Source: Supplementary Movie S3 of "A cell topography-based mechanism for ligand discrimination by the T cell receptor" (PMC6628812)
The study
The authors build a mathematical model of TCR triggering based on how long receptors stay in areas of close cell contact, and test it by imaging T cells settling on artificial membranes (supported lipid bilayers).

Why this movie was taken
It is part of the experimental tests of the model, following the cell contact and a calcium reporter in the same cell. Jurkat T cells expressing a signalling-disabled form of the rat adhesion protein CD48 settle on a bilayer presenting its partner, rat CD2; the bilayer carries no TCR ligand. Left, red: CD45, a large surface phosphatase, labelled with Alexa Fluor 568-tagged Gap 8.3 Fab and imaged by TIRF microscopy (only fluorescence close to the bilayer). Right, green: Fluo-4, brighter when intracellular calcium rises. Both panels show raw data. The printed clock runs from 00:00 to 06:28 (min:s), about 2 s per frame; playback is 10 times real time. Scale bar 5 µm.

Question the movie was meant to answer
How do the CD45 signal at the contact and the Fluo-4 signal behave over time as a T cell meets the bilayer, and how are the two related in time, if at all?

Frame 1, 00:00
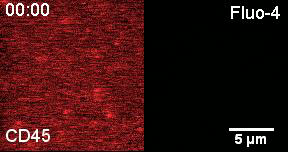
A Jurkat T cell is about to test whether contact alone can start TCR signalling, but it has not yet landed. Its TCRs have no enzyme activity of their own: the kinase Lck phosphorylates their cytoplasmic tails, and CD45, abundant and with a large, rigid extracellular domain, strips those phosphates off. In resting cells the two roughly balance. In the kinetic-segregation view, a close contact too narrow for CD45 tips that balance, and any TCR that stays inside long enough can become stably phosphorylated, even unligated. Signalling would then run through ZAP-70, LAT and PLCγ1 to IP3, which releases calcium from the ER and leads to calcium entry, brightening Fluo-4.

Here rat CD2 on the bilayer and CD48 on the cell should hold the membranes close together. Because this CD48 cannot signal and the bilayer carries no TCR ligand, adhesion supplies the contact without an agonist.

At present the CD45 channel shows only noisy background and a few scattered specks, perhaps loose Fab or membrane fragments, with no cell footprint within TIRF range. Fluo-4 is dark too, so no calcium rise is detectable; a resting cell hovering above the bilayer could be too dim to see.

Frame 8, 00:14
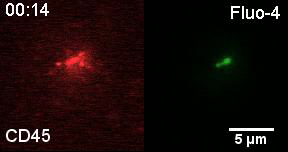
The cell is making its first contact, probably with the tips of microvilli or ruffles before its body settles. CD45-bearing membrane enters TIRF range at one site from about 00:08 and grows by 00:14 into an irregular patch roughly 3-4 µm across with a thin extension. Another touch, several micrometres away at 00:10, is gone within seconds, so only one site has held, perhaps through CD2-CD48 binding. Some of the earlier specks may therefore have been probing protrusions rather than debris.

CD45 is bright here because membrane has arrived; no CD45-depleted zone is resolved yet. The dimming around it is probably display rescaling.

Fluo-4 appears faintly at almost the same time and place, then brightens, but only in a spot under 2 µm long. A global calcium rise should light the whole cytoplasm, so this is probably resting dye carried close to the bilayer, if this channel is also surface-selective. A local calcium signal cannot be excluded, but triggering is not yet shown.

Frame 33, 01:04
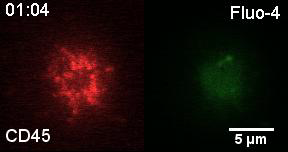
The cell is spreading from its first foothold, and CD45 is beginning to leave the contact centre. By 00:22 new CD45-bearing patches have joined the original one; the footprint then widens to roughly 7-8 µm, with fine protrusions at its edge. From about 00:32 the cell also keeps a small, separate CD45-bearing touch 2-3 µm beyond its margin, close to where the brief touch of 00:10 occurred. From about 00:40 a dim zone opens inside the footprint, and by 00:56-01:04 this is an irregular gap about 2 µm across, with CD45 roughly a quarter lower than in the membrane around it. This is what size exclusion from a tightening CD2-CD48 contact would produce, though membrane arching out of TIRF range would also look dim.

Fluo-4 now spreads faintly across the cell, including over the gap, and has risen gradually since about 00:14 as the footprint grew. That is probably resting dye arriving with the cell body; a small calcium rise is possible, but there is no sharp surge. The early spot stays put and fades over tens of seconds, unlike a brief local calcium burst. So CD45 exclusion appears to be starting before any clear calcium response.

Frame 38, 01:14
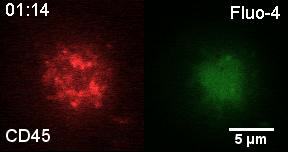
The cell is probably beginning its calcium response. Fluo-4 stays nearly flat until 01:10, then brightens over the whole cell body at 01:12 and again at 01:14, drowning out the early spot. Dye arriving with a settling cell is a poor explanation this time, because the CD45 footprint widens only slightly and makes no matching jump. An abrupt, cell-wide rise fits calcium released from the ER and spreading through the cytoplasm, perhaps with entry from outside following, though two rising frames show only the onset.

The CD45-poor centre persists, still ragged, while the brighter patches around it shift from frame to frame, as expected of mobile CD45 and moving membrane. The order is therefore contact at about 00:08, a gap from about 00:40, and calcium about 30 s later. That delay leaves time for unligated TCRs held in the gap to be phosphorylated and to activate PLCγ1, but neither step is seen here, and sequence alone does not prove cause.

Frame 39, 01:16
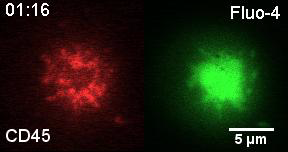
The cell has now plainly fired its calcium response: Fluo-4 jumps within one 2 s frame from a dim glow to display saturation across 3-4 µm of the cell body, with fainter signal reaching the thin margins. The separate touch beyond the margin brightens in the same frame, so it is probably the tip of a process that shares this cell's cytoplasm. After the small steps at 01:12 and 01:14, this acceleration is typical of IP3 receptors, where released calcium promotes further release from the ER. Entry through the plasma membrane may contribute, but the movie cannot separate the sources, and clipping hides the true size of the rise.

CD45 makes no matching jump. The footprint stays about 8 µm wide and the ragged central gap is no deeper than at 01:08, so neither sudden settling nor a new exclusion step explains the surge. More likely, signal built up downstream until it crossed a threshold. Fluo-4 is brightest over and around the gap; if that channel is surface-selective, the membrane there is close to the bilayer, favouring exclusion over arching. A spontaneous calcium spike remains possible in one cell.

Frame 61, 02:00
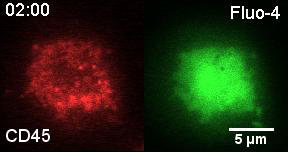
The cell keeps spreading and enlarges its CD45-poor contact while calcium stays high. Its footprint grows steadily from about 8 to 10 µm across, roughly half as much area again, and the gap widens from roughly 2 to 3-4 µm, clearest at 01:34-01:52, with CD45 densest along one side of the rim. The advancing margin reaches the separate touch by about 01:56-02:00, so that outlying process becomes part of the main contact. CD2-CD48 binding probably draws more membrane close, and signalling may add actin-driven spreading, as in other activated T cells. In the model's terms, a wider close contact would hold TCRs longer, so spreading could reinforce triggering. Exclusion is still partial: dim CD45 and a few small dots remain inside, perhaps in membrane pockets or vesicles.

Fluo-4 is most widely saturated from about 01:36 to 01:48; the saturated area then shrinks to about half by 02:00 although the glow over the cell is still widening. That suggests a decline from the peak beginning near 01:52, though bleaching could contribute. A signal saturated for over 40 s is longer than a brief calcium spike and suggests continuing release or entry through the plasma membrane. Fluo-4 remains bright over the gap, again favouring exclusion over arching.

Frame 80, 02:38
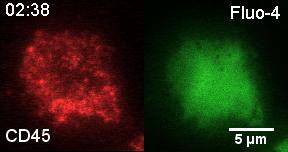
The cell is bringing calcium down from its peak while still spreading, so the two processes have separated. Fluo-4 loses its saturated core by about 02:12, keeps dropping quickly until about 02:28, and only then begins to slow, remaining far above its pre-response level. This fits pumps returning calcium to the ER and out of the cell, while store-operated entry probably sustains a lower level, as in other T cells. Bleaching may contribute, but lost contact is unlikely: the footprint widens from roughly 9-10 to 10-11 µm.

The CD45-poor zone does not keep expanding. It is clearest as an oval until about 02:20; from about 02:24 a CD45 cluster sits within its part opposite the dense rim and persists, dividing the gap. Beside the cluster CD45 stays about a third below the surrounding level at 02:38, so exclusion has been interrupted in one place rather than lost. Close contact is probably remodelling, with a pocket loosening locally, though vesicles near the membrane could look similar. The cluster appears after the calcium decline began, so it cannot have started it.

At the field edge, a neighbouring cell's CD45 and Fluo-4 signals strengthen, probably as it too spreads.

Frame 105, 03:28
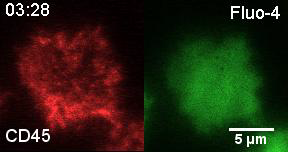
The cell has largely finished spreading and its calcium decline is slowing, with its CD45-poor contact still in place. Fluo-4 loses about 7% between 03:04 and 03:28, half the loss of the previous 24 s, and stays well above its pre-response level and evenly spread. Such slowing fits calcium entry, probably store-operated, coming close to balancing the pumps; bleaching alone would not be expected to slow so soon.

The footprint holds at about 11 µm. CD45 lines one side margin more continuously at 02:54-03:12 and stays densest along the same part of the rim as before, so the gap looks clearer again and is deepest around 03:24. The CD45 cluster inside it stays put until about 03:20, more like an anchored membrane pocket than a drifting vesicle, then loosens into streaks by 03:28. Exclusion therefore persists while calcium falls, so peak calcium does not simply track gap size.

The first neighbour's CD45 footprint expands until it meets this cell's margin, and its Fluo-4 brightens until about 03:18, but its arrival and a calcium rise cannot be separated here.

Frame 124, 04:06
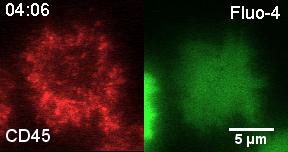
The cell is holding its contact and consolidating CD45 exclusion while calcium slowly subsides. The CD45 cluster inside the gap disperses after 03:28, and the whole gap turns hazy from about 03:34 to 03:48 before reopening; by 04:00-04:06 it is a more continuous zone roughly 5-6 µm across, ringed by punctate CD45 and with CD45 about 40% below the rim, among its clearest moments so far. The footprint stays near 11-12 µm, so CD45 is probably being redistributed within a stable contact as CD2-CD48 bonds re-close loosened pockets. Some dim CD45 remains inside.

Fluo-4 drifts down by only about 7% over this interval, with no bump as exclusion sharpens; bleaching may contribute. Clearer exclusion without renewed calcium suggests that downstream feedback or pumping, rather than contact size, now limits the signal.

The first neighbour's Fluo-4 fades while its CD45 footprint remains in view, suggesting its earlier brightening included a calcium transient. A second neighbour, on the opposite side, brightens over about 30 s to saturation, with only patchy CD45 in view; a calcium rise is likely, but its arrival also contributes.

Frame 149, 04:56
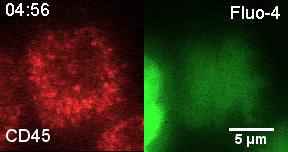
The cell keeps a CD45-poor contact as its calcium keeps falling slowly, so a large contact of this kind is not enough to hold calcium near its peak. The gap is clearest until about 04:24, roughly 5-6 µm across inside a punctate CD45 ring. A small CD45 spot appears inside it from about 04:32 and others follow, and from about 04:40 CD45 in the gap is only about a quarter below the rim, compared with 40% earlier. Pockets of loosened membrane, or vesicles near the surface, could both bring CD45 back. Fluo-4 dims evenly by about a tenth with no new spike, as expected if pumps slightly outpace waning release and entry; bleaching may contribute.

The margin is being remodelled: the CD45-rich strand reaching toward the first neighbour at 04:14 thins and is gone by 04:56, leaving a CD45-dark space between the cells. A short process still holds Fluo-4 there, so the cell has probably withdrawn or lifted only part of the extension.

The second neighbour's saturated area widens until about 04:44, so it is probably spreading with high calcium. Its different timing suggests that each cell responds on its own schedule, rather than to a shared disturbance.

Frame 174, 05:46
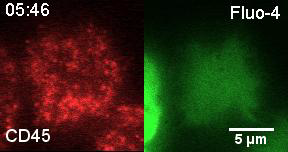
The cell's close contact is loosening in places while its calcium levels off. The CD45-poor zone is still a recognisable oval inside a ring at 05:12. From about 05:20 the ring becomes patchier, and by 05:46 CD45 clusters occupy much of the half away from the dense rim, leaving an irregular gap beside that rim. The footprint stays near 11 µm, so CD45 is probably re-entering where CD2-CD48 bonds have given way, or sits in membrane pockets or vesicles. The gap cleared again after the haze near 03:40, so lasting loss of exclusion is not established.

Fluo-4 stays within about 5% of one level, so release and entry now roughly balance pumping; this loss of exclusion has no visible calcium cost within about 30 s.

The process pointing at the first neighbour remains in place, seen clearly by its Fluo-4, while the neighbour's CD45-rich margin advances and nearly closes the space. The second neighbour is beginning to lose its saturated Fluo-4, first in one of its two lobes, so its calcium is probably starting to fall.

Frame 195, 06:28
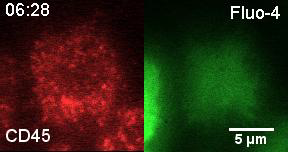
The cell partly restores its CD45-poor contact while calcium stays low. The CD45 clusters thin out from about 06:00, and by 06:14-06:20 a dim oval lies inside a CD45 rim. It stays shallower than near 04:00, with CD45 about a quarter below the surrounding membrane, and is hazy at 06:28, with CD45 still densest in the same part of the rim. Some CD2-CD48 bonds have probably re-closed loosened pockets, although much CD45 remains inside. The footprint narrows only slightly, to about 10 µm.

Fluo-4 varies by less than a tenth without a new spike, so this partial return of exclusion does not restart the response. The second neighbour's saturated area keeps shrinking, suggesting that its calcium is falling from a high level.

Over the movie, contact came first, CD45 exclusion began about 30 s later, and calcium surged about 30 s after that, then declined while exclusion persisted with interruptions. This order fits ligand-independent triggering by segregation, with exclusion linked to onset rather than to calcium level. One cell cannot prove cause, and TCR phosphorylation was not imaged. On similar rat CD2 bilayers, nickel-chelating anchor lipids alone triggered calcium, and blocking them left CD45 exclusion intact while few cells signalled (PMC7859345); whether that applies here is not known.

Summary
T cell receptors are phosphorylated by Lck and dephosphorylated by CD45. In the kinetic-segregation view, a close contact that excludes CD45 lets receptors that linger there stay phosphorylated, even without ligand, and leads through PLCγ1 and IP3 to calcium release. Here CD2-CD48 adhesion supplies the contact.

The Jurkat cell touched down at about 00:08 and spread. From about 00:40 CD45 thinned in the centre, leaving a ragged gap about 2 µm wide by 01:04, with CD45 only about a quarter below its surroundings. Fluo-4 rose across the cell body at 01:12-01:14 and saturated at 01:16, and a small outlying process lit up in the same frame. The footprint kept widening, from about 8 µm at the surge to about 11 µm by 03:00, and the gap reached 5-6 µm by 04:06. Calcium fell from about 01:52, quickly and then slowly, and levelled off after about 05:00 above its pre-response level, probably through store-operated entry; bleaching may exaggerate the fall. CD45 exclusion was interrupted by a local cluster from 02:24, a haze near 03:40 and clusters near 05:46. It was strongest at about 03:24 and 04:00-04:24, weaker from about 04:40, and still visible as a hazy zone at 06:28.

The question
CD45 first arrives with the landing membrane, then becomes depleted centrally while remaining dense around the edge. Fluo-4 stays low for about a minute, surges, then declines. Visible depletion precedes the surge by about 30 s, and contact precedes it by about 65 s. After onset the two part: the gap grows and persists while calcium falls (01:14, 02:38, 04:06, 06:28).

The movie answers the time order clearly for this cell, but the relationship only partly. The order fits ligand-independent triggering by CD45 exclusion. One cell, with no membrane marker, no receptor phosphorylation readout and no non-excluding control, cannot show cause. A later study of CD48-expressing Jurkat cells found that nickel-chelating anchor lipids trigger calcium by themselves: blocking the bilayer left CD45 exclusion unchanged but cut signalling cells to 11% (PMC7859345). Its cells carried fewer TCRs, and how CD2 is anchored here is not stated, so this remains an open alternative.

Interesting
1. Calcium fires while the gap is small and leaky (01:14), and about half of the final footprint is gained afterwards. A modest contact may suffice, with signalling then promoting spreading; on other bilayers, T cells lacking the TCR make few contacts and do not spread (PMC11969063). The order is clear; the feedback is a guess. Test: measure gap area at onset in many cells, and block calcium or Src-family kinases to see whether spreading stalls.

2. Calcium falls while the contact enlarges (02:38 to 04:06). Feedback, receptor loss or calcium clearance may limit the response. I am fairly sure of the decline, less of its size because of clipping and bleaching. Test: use a ratiometric calcium reporter with ZAP-70 recruitment imaging, and block store-operated entry.

3. CD45 re-enters and partly leaves one side of the gap, while the opposite rim stays dense. Adhesion may loosen and re-close locally, with the cortex or membrane folds holding CD45 at the rim. Confidence is moderate, since vesicles or folds could look alike. Test: image CD2, a membrane dye and actin together, with interference microscopy for membrane height.

